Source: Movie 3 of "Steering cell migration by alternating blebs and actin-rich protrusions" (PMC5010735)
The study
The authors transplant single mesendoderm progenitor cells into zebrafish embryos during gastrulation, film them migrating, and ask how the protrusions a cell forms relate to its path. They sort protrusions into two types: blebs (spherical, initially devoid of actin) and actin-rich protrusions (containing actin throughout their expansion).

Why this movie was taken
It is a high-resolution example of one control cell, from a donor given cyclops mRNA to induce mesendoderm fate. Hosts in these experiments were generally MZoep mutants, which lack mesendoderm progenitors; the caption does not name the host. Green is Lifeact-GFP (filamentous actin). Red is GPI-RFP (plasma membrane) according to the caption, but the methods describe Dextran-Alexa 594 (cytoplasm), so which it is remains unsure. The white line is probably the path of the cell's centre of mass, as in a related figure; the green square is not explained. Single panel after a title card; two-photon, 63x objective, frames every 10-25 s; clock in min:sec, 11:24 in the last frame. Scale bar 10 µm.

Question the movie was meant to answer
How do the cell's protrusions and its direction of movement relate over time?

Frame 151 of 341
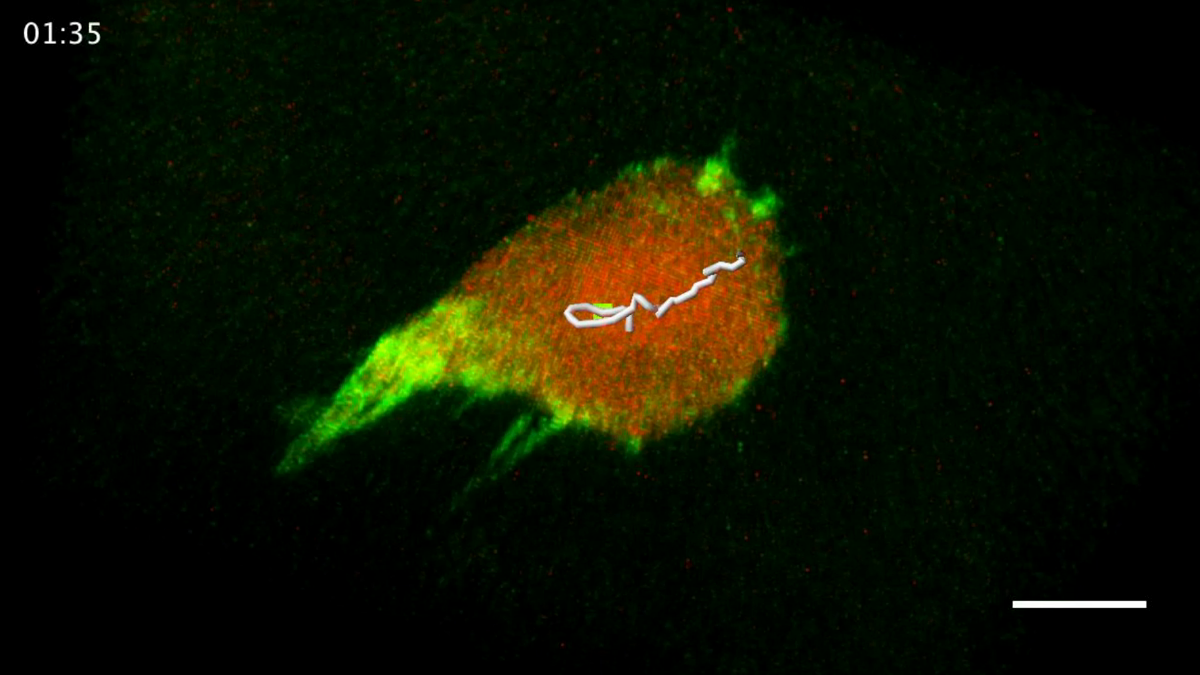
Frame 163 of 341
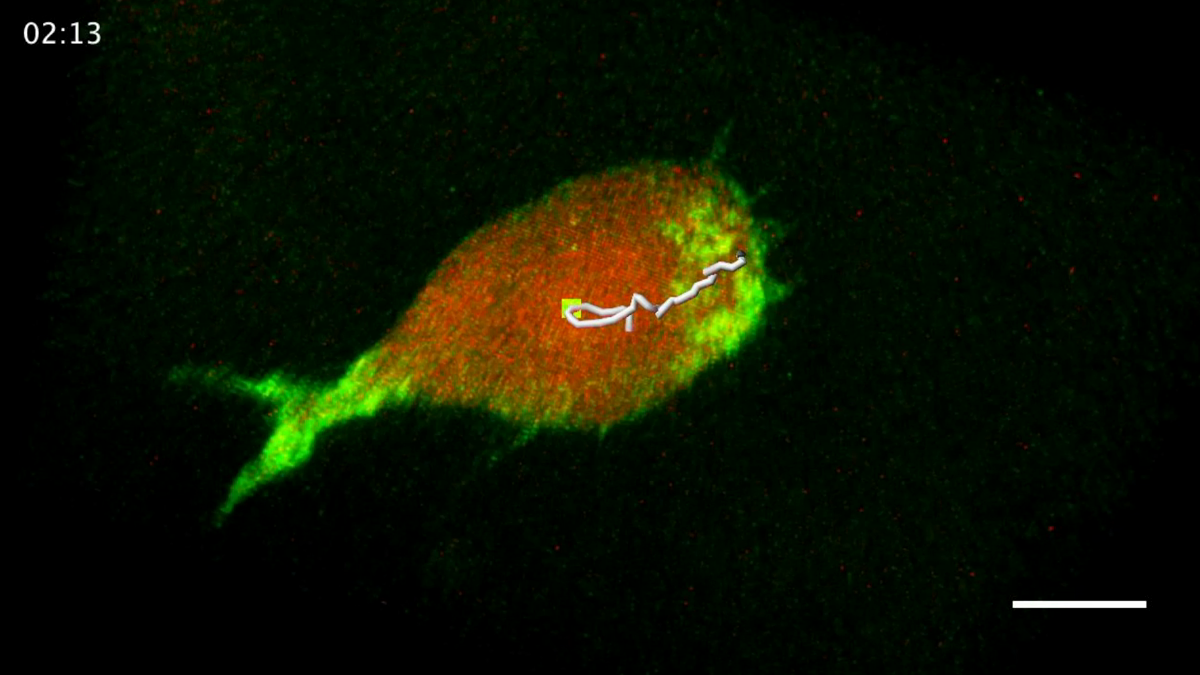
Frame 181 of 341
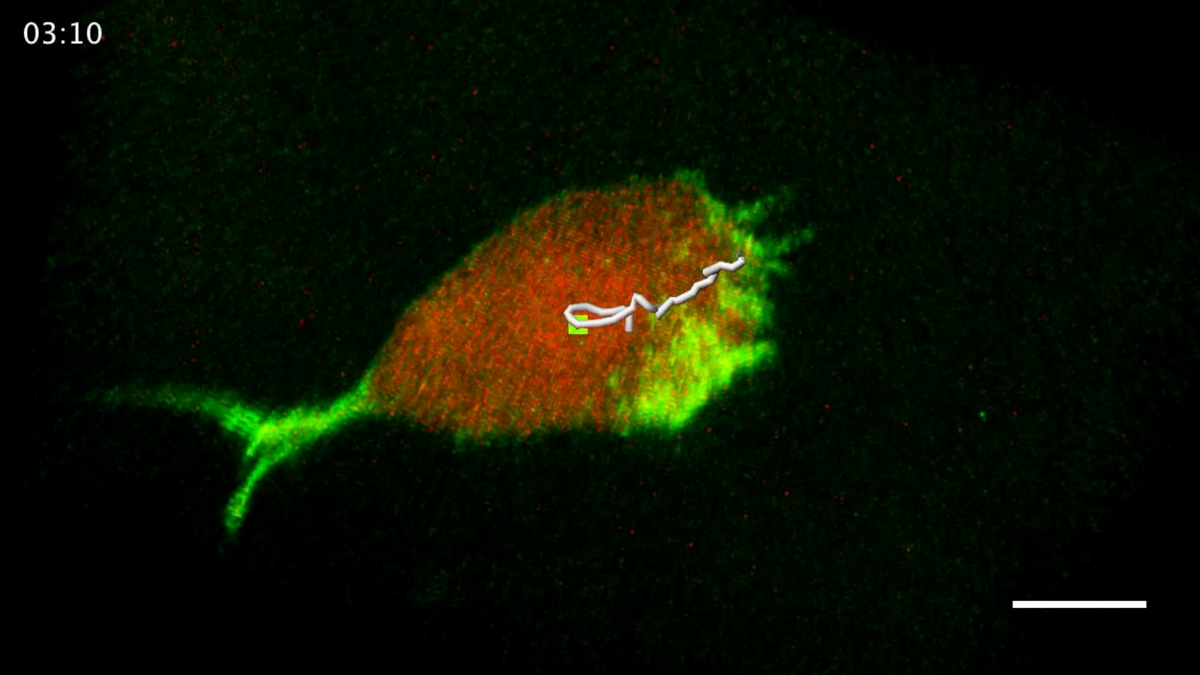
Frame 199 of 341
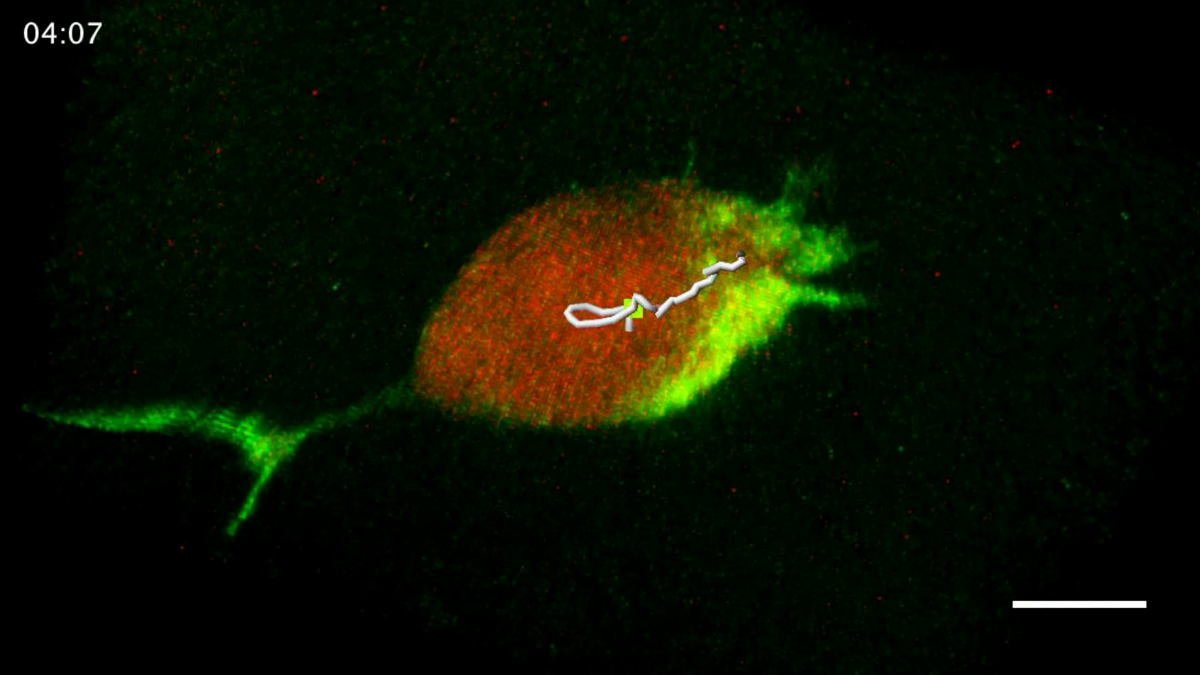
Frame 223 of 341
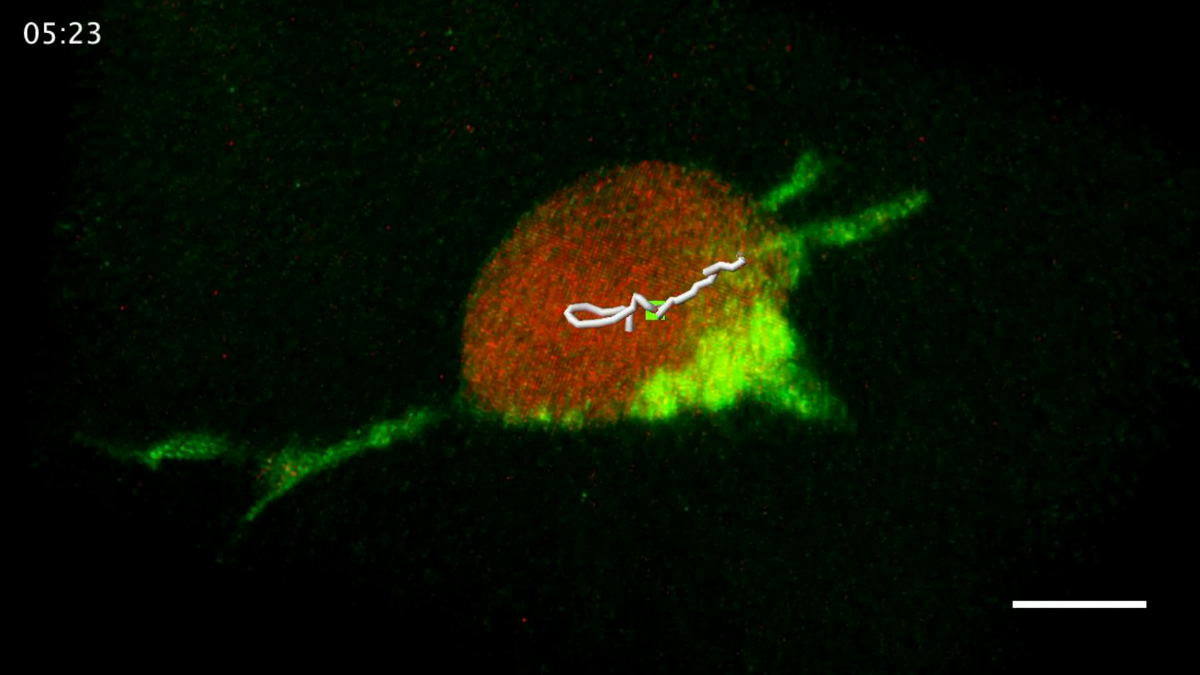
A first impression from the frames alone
The abandoned arm keeps one prong fixed and grows the other while nearly disconnected from the body. In the frames, one prong tip stays within about 1 µm of the same place from 02:13 to 04:26. Over the same time the sister prong advances roughly 10 µm away from the body, which is leaving in the opposite direction. The stalk joining them becomes thin, dim and almost empty of the second label. An arm that has lost leadership would be expected to stop or retract. Inference: the arm holds enough actin machinery and membrane to protrude locally, perhaps using the fixed prong as an anchor. The alternative is that host cells, which are unlabelled, drag the prong outward. The background describes loss or gain of protrusions, not protrusion by an abandoned one.

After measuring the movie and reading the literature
A cell's old arm briefly keeps growing
After one migrating zebrafish embryo cell turned round, one prong of its old front arm lengthened the wrong way for about two more minutes while the other prong and the fork stayed put, and then the whole arm was pulled back into the cell.

The tests that would show why the prong grows (host label, 3D, actin turnover, a laser cut) cannot be run here. What follows is one event in one cell, with partial parallels.

A zebrafish mesendoderm cell sends a thick actin-rich arm left, then builds an actin cap on its right and moves that way. The first reader saw one prong of the old arm stay put while the other grew. That is correct. Between 02:13 and 04:26 the lower tip shifts 1.3 µm while the upper tip advances about 10 µm; the early tip is faint and threshold-dependent. The body turns at about 02:32-02:51, so about 7.5 µm came after the turn. The fork stays still, ruling out drift and drag of the whole arm.

'Nearly disconnected' needs correcting. About 7 of the 10 µm were gained by 03:29 with the stalk still rich in actin; only the last 3 µm came as it thinned, and it later brightened. From about 05:00 the prong recoils and by about 08:00 the arm is back at the body. Little red in the stalk is expected of a cytoplasmic dye.

Lifeact in the outer prong tripled between 02:51 and 03:48 while the arm's total changed little, suggesting that actin was moved within the arm. But the traced prong sum stops rising after 03:29 and its signal per length falls, so the last part could be thinning or pulling by an unlabelled host cell. Tip polymerisation and anchoring by the fixed prong are untested.

The exact event was seen in none of the 4 other movies. Arms facing away from the new front lengthen in 3 of 4, chosen by eye. In Movie 1 the arm gains about 8.5 µm as the body leaves, though it is not shown to be a former leader. In Movie 2 an arm gains about 6.6 µm, but the body drifts slightly towards it. Movie 5 is by eye; Movie 4 shows none. Against generality, Movie 2's first leading arm simply shortens.

The paper uses Movie 3 for turning by a new protrusion and pools angles without following old arms. Nearest in print, dendritic cells retract losing protrusions unless microtubules are removed, when these keep migrating; zebrafish mesoderm protrusions live for minutes with their own actin assembly. This is a clear but modest single example of a known kind of protrusive autonomy.

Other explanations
1. Host cell or tissue pulls one prong (about 22%). For: hosts unlabelled; curved prong; no signal gain after 209 s in a check and thinning thereafter; recoil from 304 s. Against: node and sister prong do not move; early several-fold gain in the outer prong, though inflow could supply that under pulling too. Not excluded.
2. Rotation of a prong into the plane (about 10%). For: no z information in the movie. Against: Figure S3C pools protrusions as almost all perpendicular to the yolk-ectoderm axis; it does not show this prong.
3. Retraction fibre (about 5%). Explains the lengthening stalk, whose far end is fixed; does not explain a free tip advancing beyond the fixed node.
4. Drift, scaling or threshold (about 3%). Threshold affects the early tip by up to 5 µm; later thresholds agree, saturated fraction below 0.2%.
Low red in the stalk is ordinary for a cytoplasmic dye (dextran in Methods and Figure 2) in a thin process.

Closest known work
Nearest: PMC7265309 (opened in passages): dendritic cells normally retract 'loser' protrusions; under nocodazole competing protrusions keep migrating until the cell ruptures. Same: an outcompeted arm can stay protrusive. Left as new: one untreated embryonic cell whose old arm grows on one prong and is then retrieved.
PMC11871229 (opened in passages): lifetime, length and in-protrusion F-actin assembly in zebrafish mesoderm; control lifetime near 8 min and length near 17 µm by my arithmetic from its percentages. Arms after reversal not described in the passages read.
PMC2994655 (opened in passages): protrusion types in the same progenitors; no old-arm growth in passages read.
PMC3914813 (search opening only): protrusions repeatedly appear and retract in all directions and one can take the lead.
Motile cell fragments and severed growth cones are established knowledge; the searches did not retrieve the primary papers.

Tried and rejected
Automatic path tracing misplaced the node at 133-171 s, so those values are dropped; from 190 s it is usable and speaks against late actin gain. Drift, saturation and repeated frames rejected. 'Severed arm' rejected: the stalk brightens again and the arm is retrieved. Anchor role: no test available. In Movie 2 automatic tips at frames 653-680 jump with threshold, and Movie 1 tips reach the image edge, so those rates are approximate.

